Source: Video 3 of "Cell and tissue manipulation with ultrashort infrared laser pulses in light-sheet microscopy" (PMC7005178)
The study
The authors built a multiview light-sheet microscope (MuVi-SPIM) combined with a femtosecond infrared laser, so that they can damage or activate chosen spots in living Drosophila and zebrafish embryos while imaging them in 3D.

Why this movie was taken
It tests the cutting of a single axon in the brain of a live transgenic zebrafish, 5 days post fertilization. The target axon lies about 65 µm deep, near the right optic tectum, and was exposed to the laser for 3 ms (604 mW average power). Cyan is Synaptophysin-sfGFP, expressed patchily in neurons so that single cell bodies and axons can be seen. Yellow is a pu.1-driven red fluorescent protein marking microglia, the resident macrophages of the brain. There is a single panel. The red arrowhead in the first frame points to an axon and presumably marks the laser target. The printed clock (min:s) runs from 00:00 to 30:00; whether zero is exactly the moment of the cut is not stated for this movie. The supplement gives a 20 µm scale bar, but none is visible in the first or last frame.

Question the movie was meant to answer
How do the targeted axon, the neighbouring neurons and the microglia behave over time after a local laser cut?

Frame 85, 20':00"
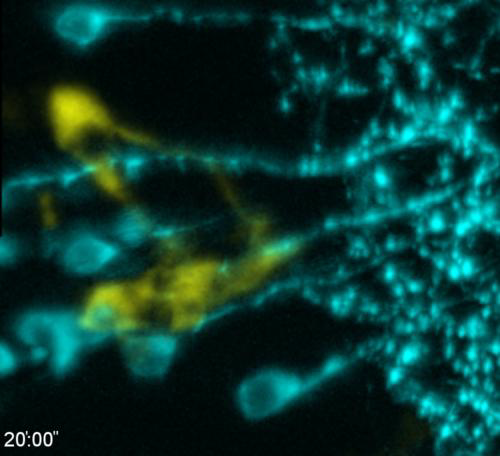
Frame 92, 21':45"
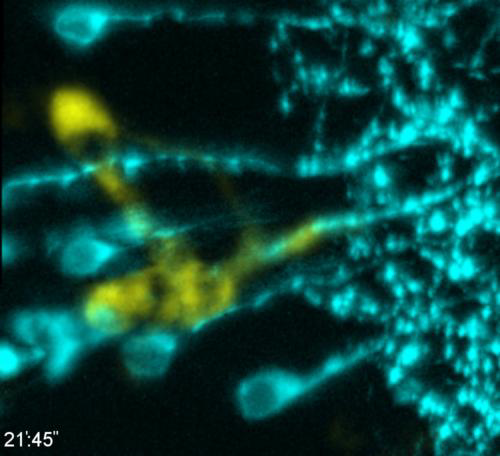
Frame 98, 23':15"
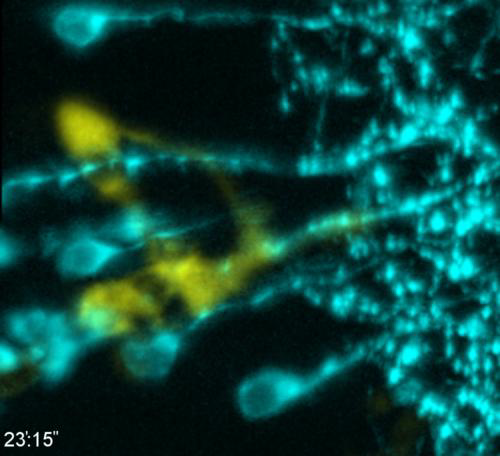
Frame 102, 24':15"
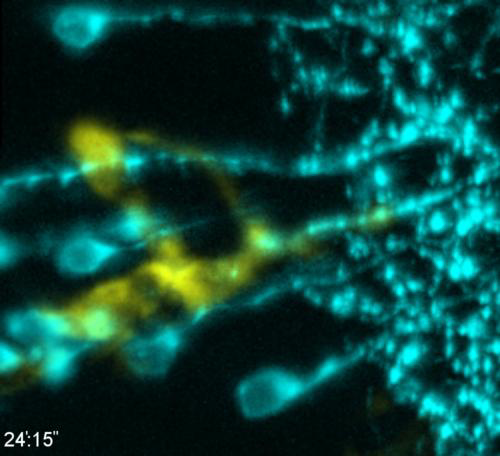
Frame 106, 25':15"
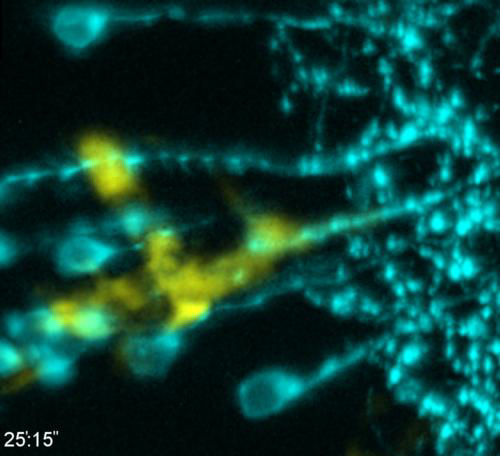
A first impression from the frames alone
The cut axon starts to be reeled in only after a second microglia's process joins the first one's arm. Seen: the first microglia wraps the distal axon from about 6:00 to 11:15 and lets go by 12:15, and the axon stays in place. The rear microglia's axon-following process reaches the stump region at about 19:30-20:00. Bead sliding toward the wound starts at about 20:30 and speeds up after 25:15. By 29:00 the axon is gathered at the base of that process, not at the target spot or at either cell body. Inference: two microglia may anchor and haul together, so one wrap alone is not enough. Alternatives are slow weakening of the axon's attachments, delayed recoil, or coincidence. This is one axon, and contact between the two cells is not resolved in depth.

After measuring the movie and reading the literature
Microglia may reel in a cut axon late
In one laser-cut axon in a living zebrafish brain, the far piece suddenly starts sliding toward the wound after about 20 minutes, just as two microglial processes reach its loose end almost together; which one, if either, causes the sliding cannot be told, and the axon had already shifted a little while only the first microglia was on it.

What could not be tested comes first. This is one axon in one movie. No cut without microglia, or with only one, exists to compare, and no force or depth data are available. A test of pulling, whether axon speed follows the motion of the microglial tip, was negative.

The first reader proposed that the distal piece of a cut axon is reeled in only once a second microglia's process joins the first one's arm. The reeling is real. In a drift-corrected kymograph, beads are nearly still from 13:00; then the stump and two beads start toward the wound between 20:00 and 20:45 (three of three fitted points). Speed jumps to 8-16 px/min (about 1-2 um/min), slows around 23:00-24:30 and later reaches 29-37 px/min. Neuropil and the one usable uncut axon do not slide. By 29:00 the GFP is heaped at the foot of the rear process, and GFP moves along that process from 25:45, which suggests real contact late on.

Two parts of the reading fail. The axon did not stay put during the first contact: a bead moved about 15 px toward the wound between 1:00 and 6:30 and the axon kinked beside the moving first cell, before the rear process came near. The shift was modest and stopped. And the rear process does not arrive alone. The microglial mass re-extends an arm over the stump, reaching its edge at 19:15-19:30 and its centre at 20:00, while the rear tip merges with it at 19:30-20:00. At 15 s per frame, in projection, these cannot be separated. The paper counts four microglia on site by about 15 min, so 'two' is not isolated.

The most likely account, at about 65%, is that microglial grip on the free end draws the axon in. The far bead starts at 20:15, three minutes before microglial signal reaches it, so movement is transmitted along the axon. Whether the force comes from microglia, or from shortening or loosening of the axon itself, is untested; the missing speed relation speaks for the latter.

The source paper already says the remaining axon 'was dragged away by one microglia' at 8.5 min. Its figure jumps from 16:15 to 30:00. The late abrupt phase is an unreported detail that qualifies that sentence. Morsch 2015 found only the first microglia clears a dying neuron. Cooperative hauling is possible, but unproven here.

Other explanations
Probabilities sum to 100.
1) The first mass's renewed arm is enough, rear process a bystander at onset: 37%. For: arm reaches the stump before or with the rear tip; axon shifted 15 px during the first cell's contact. Against: the first wrap (to 11:15) gave no sustained sliding; GFP later moves along the rear process.
2) Two-process cooperation: 18%. For: timing, gathering at the joint. Against: arm contact is simultaneous, 1 axon, four microglia on site by the paper's count, speed unrelated to tip motion.
3) Rear process alone: 10%. For: GFP along it from 25:45. Against: it did not arrive alone.
4) Axon-intrinsic shortening or loosening, without microglial force: 20%. For: no speed-tip correlation, bead 225 and bead 184 draw closer by about 9 px in the first 75 s (identity uncertain), late acceleration. Against: abrupt start at contact.
5) Delayed passive recoil: 10%. Against: motion is toward the wound, after about 7 min near rest.
6) Artefact or bead misidentification: 5%. Against: neuropil and upper axon are still, sliding is visible by eye.

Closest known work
Nearest: PMC7005178 (source; passages and Fig 3 opened): same axon; reports dragging by one microglia and arrival of four. New here: the 20:15 onset, its coincidence with two processes, and the earlier small shift.
PMC4553390 (Morsch 2015, passages opened): UV-killed zebrafish spinal neurons; several microglia may rush in, but in all cases one stays and clears. Differs: several stay on this axon; no sliding described in passages read.
PMC9674339 (Moller 2022, passages opened): zebrafish microglia engulf one apoptotic neuron at a time; concerns branches of one cell.
PMC12491826 (abstract only): macrophages pull airineme vesicles in zebrafish.
PMC3780720 (opening only): peripheral axon degeneration in zebrafish.
No hit in 10 title/abstract searches described two microglia hauling one cut axon.

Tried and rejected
Pulling test: bead velocity against red-tip velocity, no correlation; the tip mixes several cells, so this is a weak negative. Separation of merge from arm contact: failed, both fall in 19:15-20:00. First ridge tracker jumped between beads after 20:30 and was replaced by a waypoint-guided search, so late tracks depend on hand-placed waypoints. First control kymographs used wrong coordinates, redone in a check. Lower-axon control too weak. Cross-correlation after 21:00 unreliable, not used. Lowest red threshold (10) gave spurious arrivals at 137 and 225, not used.

